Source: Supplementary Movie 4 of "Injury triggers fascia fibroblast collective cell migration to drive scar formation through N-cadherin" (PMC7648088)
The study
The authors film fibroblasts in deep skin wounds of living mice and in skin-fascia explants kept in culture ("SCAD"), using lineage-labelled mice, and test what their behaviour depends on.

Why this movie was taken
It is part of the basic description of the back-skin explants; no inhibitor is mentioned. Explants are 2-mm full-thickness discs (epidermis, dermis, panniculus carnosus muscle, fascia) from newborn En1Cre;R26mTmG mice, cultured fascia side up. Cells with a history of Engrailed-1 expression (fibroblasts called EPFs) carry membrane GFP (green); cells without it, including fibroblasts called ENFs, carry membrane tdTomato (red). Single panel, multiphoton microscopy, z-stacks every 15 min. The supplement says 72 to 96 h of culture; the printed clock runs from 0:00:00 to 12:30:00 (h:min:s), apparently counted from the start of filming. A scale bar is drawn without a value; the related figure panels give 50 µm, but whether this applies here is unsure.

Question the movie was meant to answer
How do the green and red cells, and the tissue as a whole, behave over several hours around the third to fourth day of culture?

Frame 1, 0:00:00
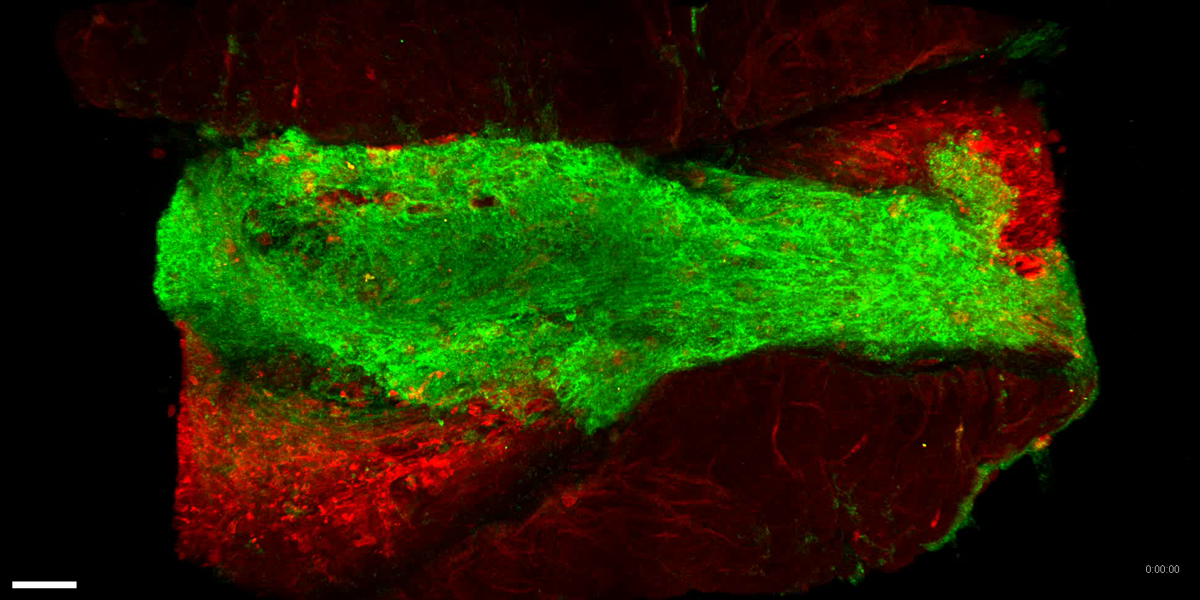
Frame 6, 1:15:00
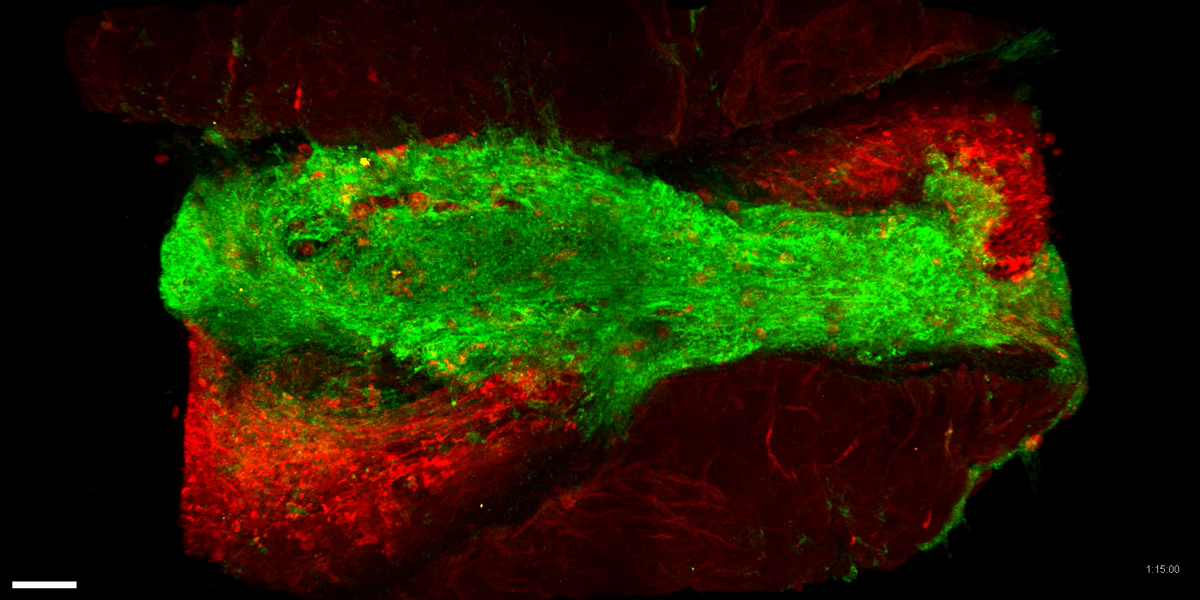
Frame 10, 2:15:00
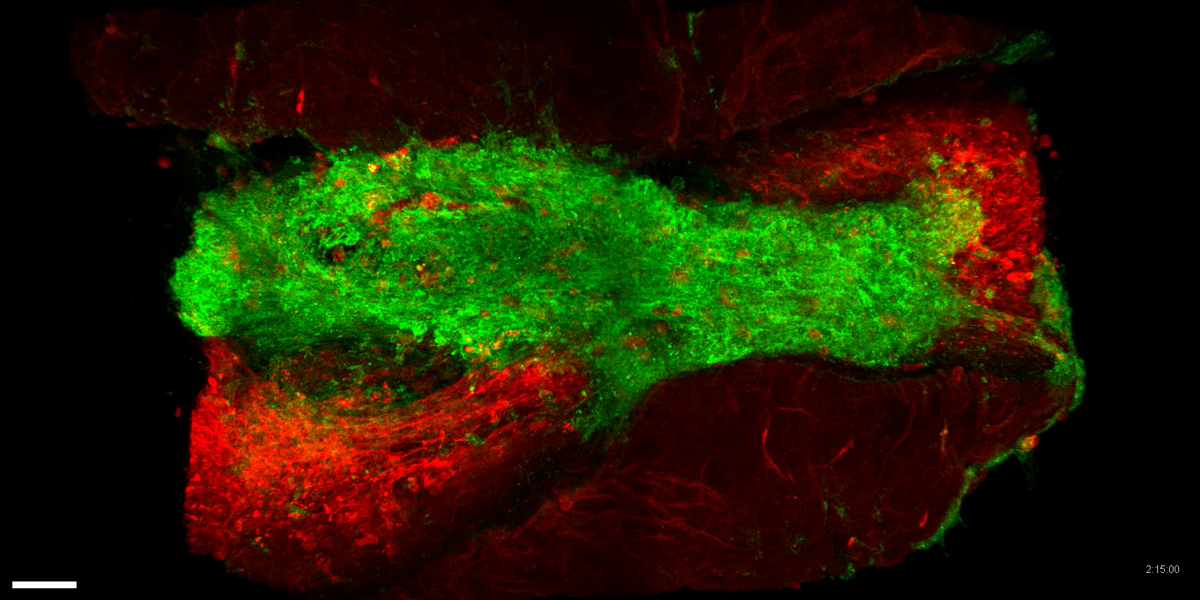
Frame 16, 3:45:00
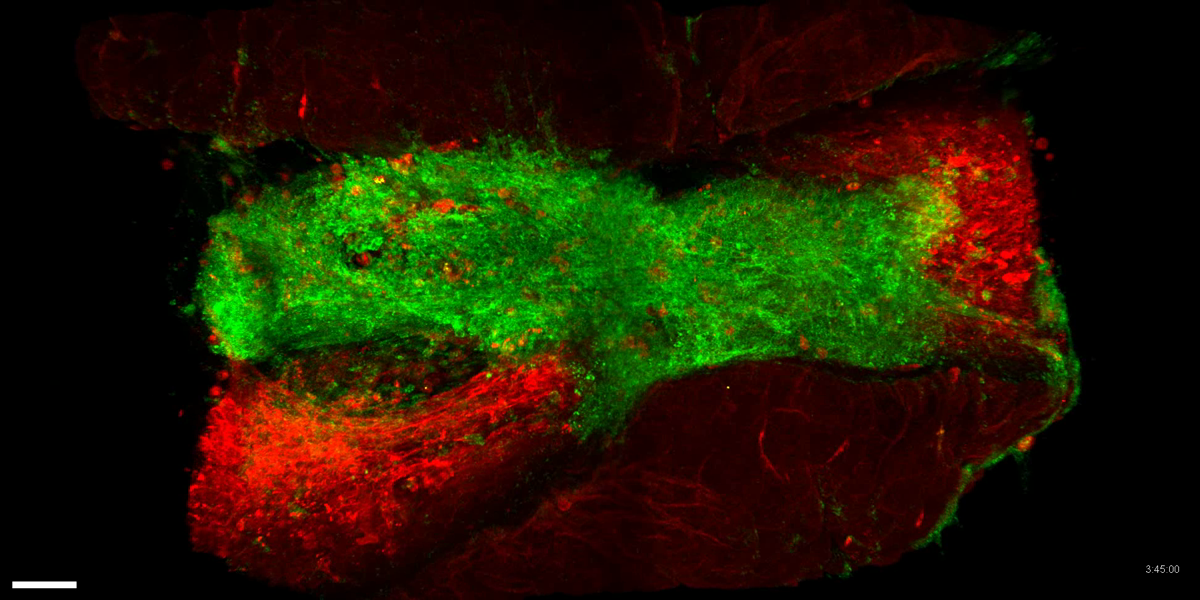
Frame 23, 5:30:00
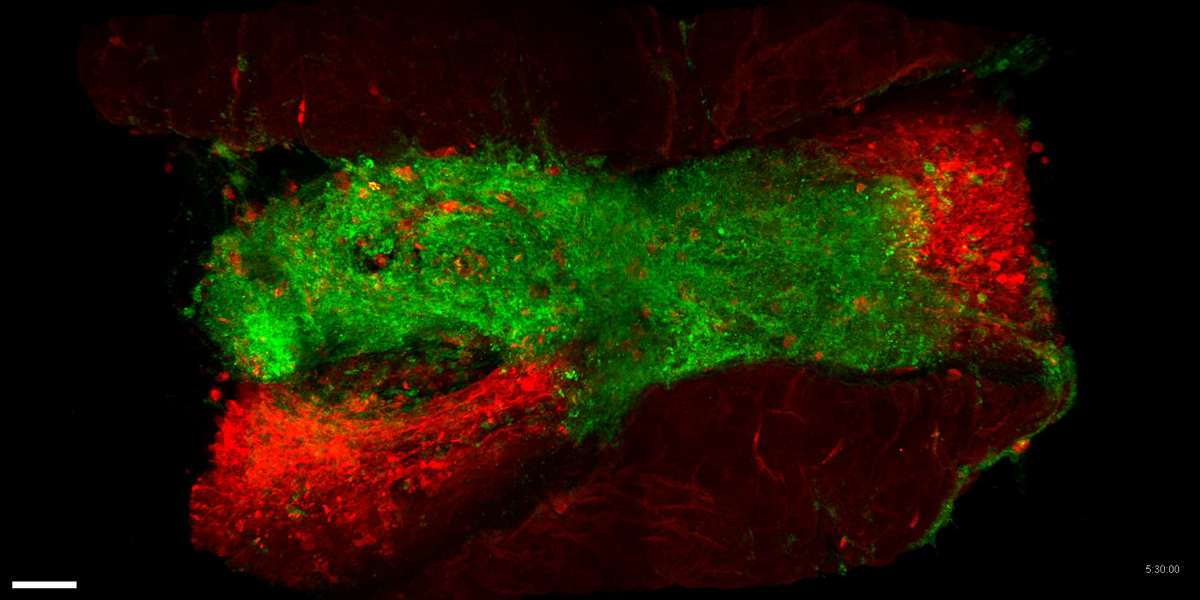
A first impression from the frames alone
Contraction comes in three phases: inward pull, partial return, then a second contraction led by the margins. Seen: interior landmarks move toward the neck fastest at about 0:45-1:30, stall near 6:45, and drift back from about 7:15. The flanks and both outer ends then retract, mostly after 11:30, while the broad-end interior does not follow. Established: fibroblast-matrix sheets usually shorten steadily toward a plateau. Inference: a reversal followed by a new pull from elsewhere suggests two force sources, perhaps fascial fibroblasts first and deeper dermis or muscle later, or slow stress build-up and slippage. Weakening of cells under imaging or a change in tilt could mimic the middle phase.

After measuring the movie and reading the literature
Wound-tissue sheet pulls in, slips back, then shrinks
In one cultured piece of newborn mouse skin, the scar-forming cell sheet shortened by about a third over seven hours, slid partly back over the next four, and then the whole piece shrank while drifting; the cause is untested and the one comparable untreated piece measured did not slide back.

What is missing comes first. No depth, viability or force measure exists here, and the return appears in 1 explant and in 0 of 4 other movies measured. Movie 5, the one comparable untreated explant, halves its area over 13.75 h without any return. The motion is shown; its cause is not.

The three phases are in the pixels. The green fascia sheet first gathers from both ends: its interior gap travels about 120 px toward the neck and the sheet is 37% shorter along its axis when motion stops at 6:45-7:00. From 7:15 the gap slides back until about 11:15, recovering a fifth to a quarter of the shortening. Flow, template matching and 287 checked tracks agree. Flank width keeps falling slowly throughout, so drift or zoom cannot be the reason.

The left end of the sheet behaves like a stretched strip: it lengthens while the interior shortens and shortens when the interior re-expands. By the stall the sheet has lost its aligned texture, looks granular, and its green signal has nearly halved and levelled off. I lean to lost tension with partial elastic recoil, at about 45%. Several measurements oppose this. The right-end bins shortened mostly before the return. The right red patch finished shorter than it started. The lower-left red tissue never recoiled, and alignment was falling from the first hours. An active counter-pull by the ends or neighbouring swarms is a strong rival: the right half stopped shortening near 2:15 while the broad half pulled on to 7 h. Local unrolling in depth also stays open.

The last phase differs from the reader's account. Margins had narrowed from the first frame, slowed near 8-9 h, and sped up from 9:30-10:00. By the end nearly the whole explant shrinks as one body (affine R2 0.93-0.96 after trimming), with the broad centre lagging, alongside vertical drift and dimming. A bulk or mounting change fits better than a second force source, but late dermal or muscle pulling is not excluded.

The source paper states that swarms change direction every one to two hours and that back-skin shows 'periodic shrivelling and relaxation'. Its analysis of this movie covers only the first three hours (Fig. 2). I saw one slow cycle, not that period, but could not open Fig. 3i or the supplementary figures. Release of cell-held contraction is known from scaffolds (PMC6498124). What remains new is one slow partial return in one explant: real, probably ordinary.

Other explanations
(a) Tug-of-war between swarms or active pull by the ends. For: the halves turn hours apart; the right red patch shortens from about frame 20 and passes its starting length; the paper counts at least four swarms here. Against: no measure of force. 30%, can combine with recoil.
(b) The paper's periodic 'shrivelling and relaxation'. For: same tissue. Against: the paper gives 1-2 h for direction changes; gap velocity shows one slow cycle; none in Movie 5. Fig. 3i was not viewed, so its period is unchecked. 15-20%.
(c) Local unrolling or sinking in depth seen in projection. For: 2D view only; explants bend and cells move down. Against: a rigid tilt fails because neighbouring zones strain in opposite senses; local unrolling is not excluded. 20%.
(d) Reader's two layers (fascia first, dermis or muscle later). For: dim flanks shrink late. Against: they narrowed from frame 1, and nearly everything shrinks together late with drift and dimming; no muscle marker. 10-15%.
(e) Drift, zoom or splice: excluded for phases 1-2 (no jumps or repeats; flanks do not reverse); not excluded as part of phase 3.
Shares overlap and do not sum to 100%.

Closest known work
PMC7648088 (opened; source, nearest): states 1-2 h direction changes and periodic shrivelling and relaxation in back-skin explants. Left as new: one slow partial return at 7-11 h in 1 explant, with the left end shortening as the interior re-expands.
PMC6498124 (opened in passages): dermal fibroblasts contract a collagen scaffold; after decellularisation no contraction remains at days 3 and 7, part remains at day 14 (57% axial). Same: shortening held by cells is wholly or partly released. Differs: scaffold, deliberate cell removal, no live tracking.
Abstract only: PMC5037370 (microtissue viscoplasticity after lysis), PMC6414652 (adhesion failure and matrix recoil in single cells), PMC9911700 (light-driven contraction in fibroblast microtissues), PMC12187822 (osmotic compression relaxes fibroblast microtissues).

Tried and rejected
Zoom, drift, splice and repeat checks: do not explain phases 1-2. Rigid tilt: rejected by opposite-sign strains along the axis; local unrolling not rejected. 'Margins lead a second contraction': margins move most, but near-uniform shrinkage also gives that, and they narrowed from frame 1. 1-2 h oscillation: not seen in gap velocity at 15-min sampling. Recurrence: 0 of 4. Simultaneous recoil at both ends: supported at the left, not by the right bins, so that claim was narrowed. Not possible: depth tracking, viability, force.

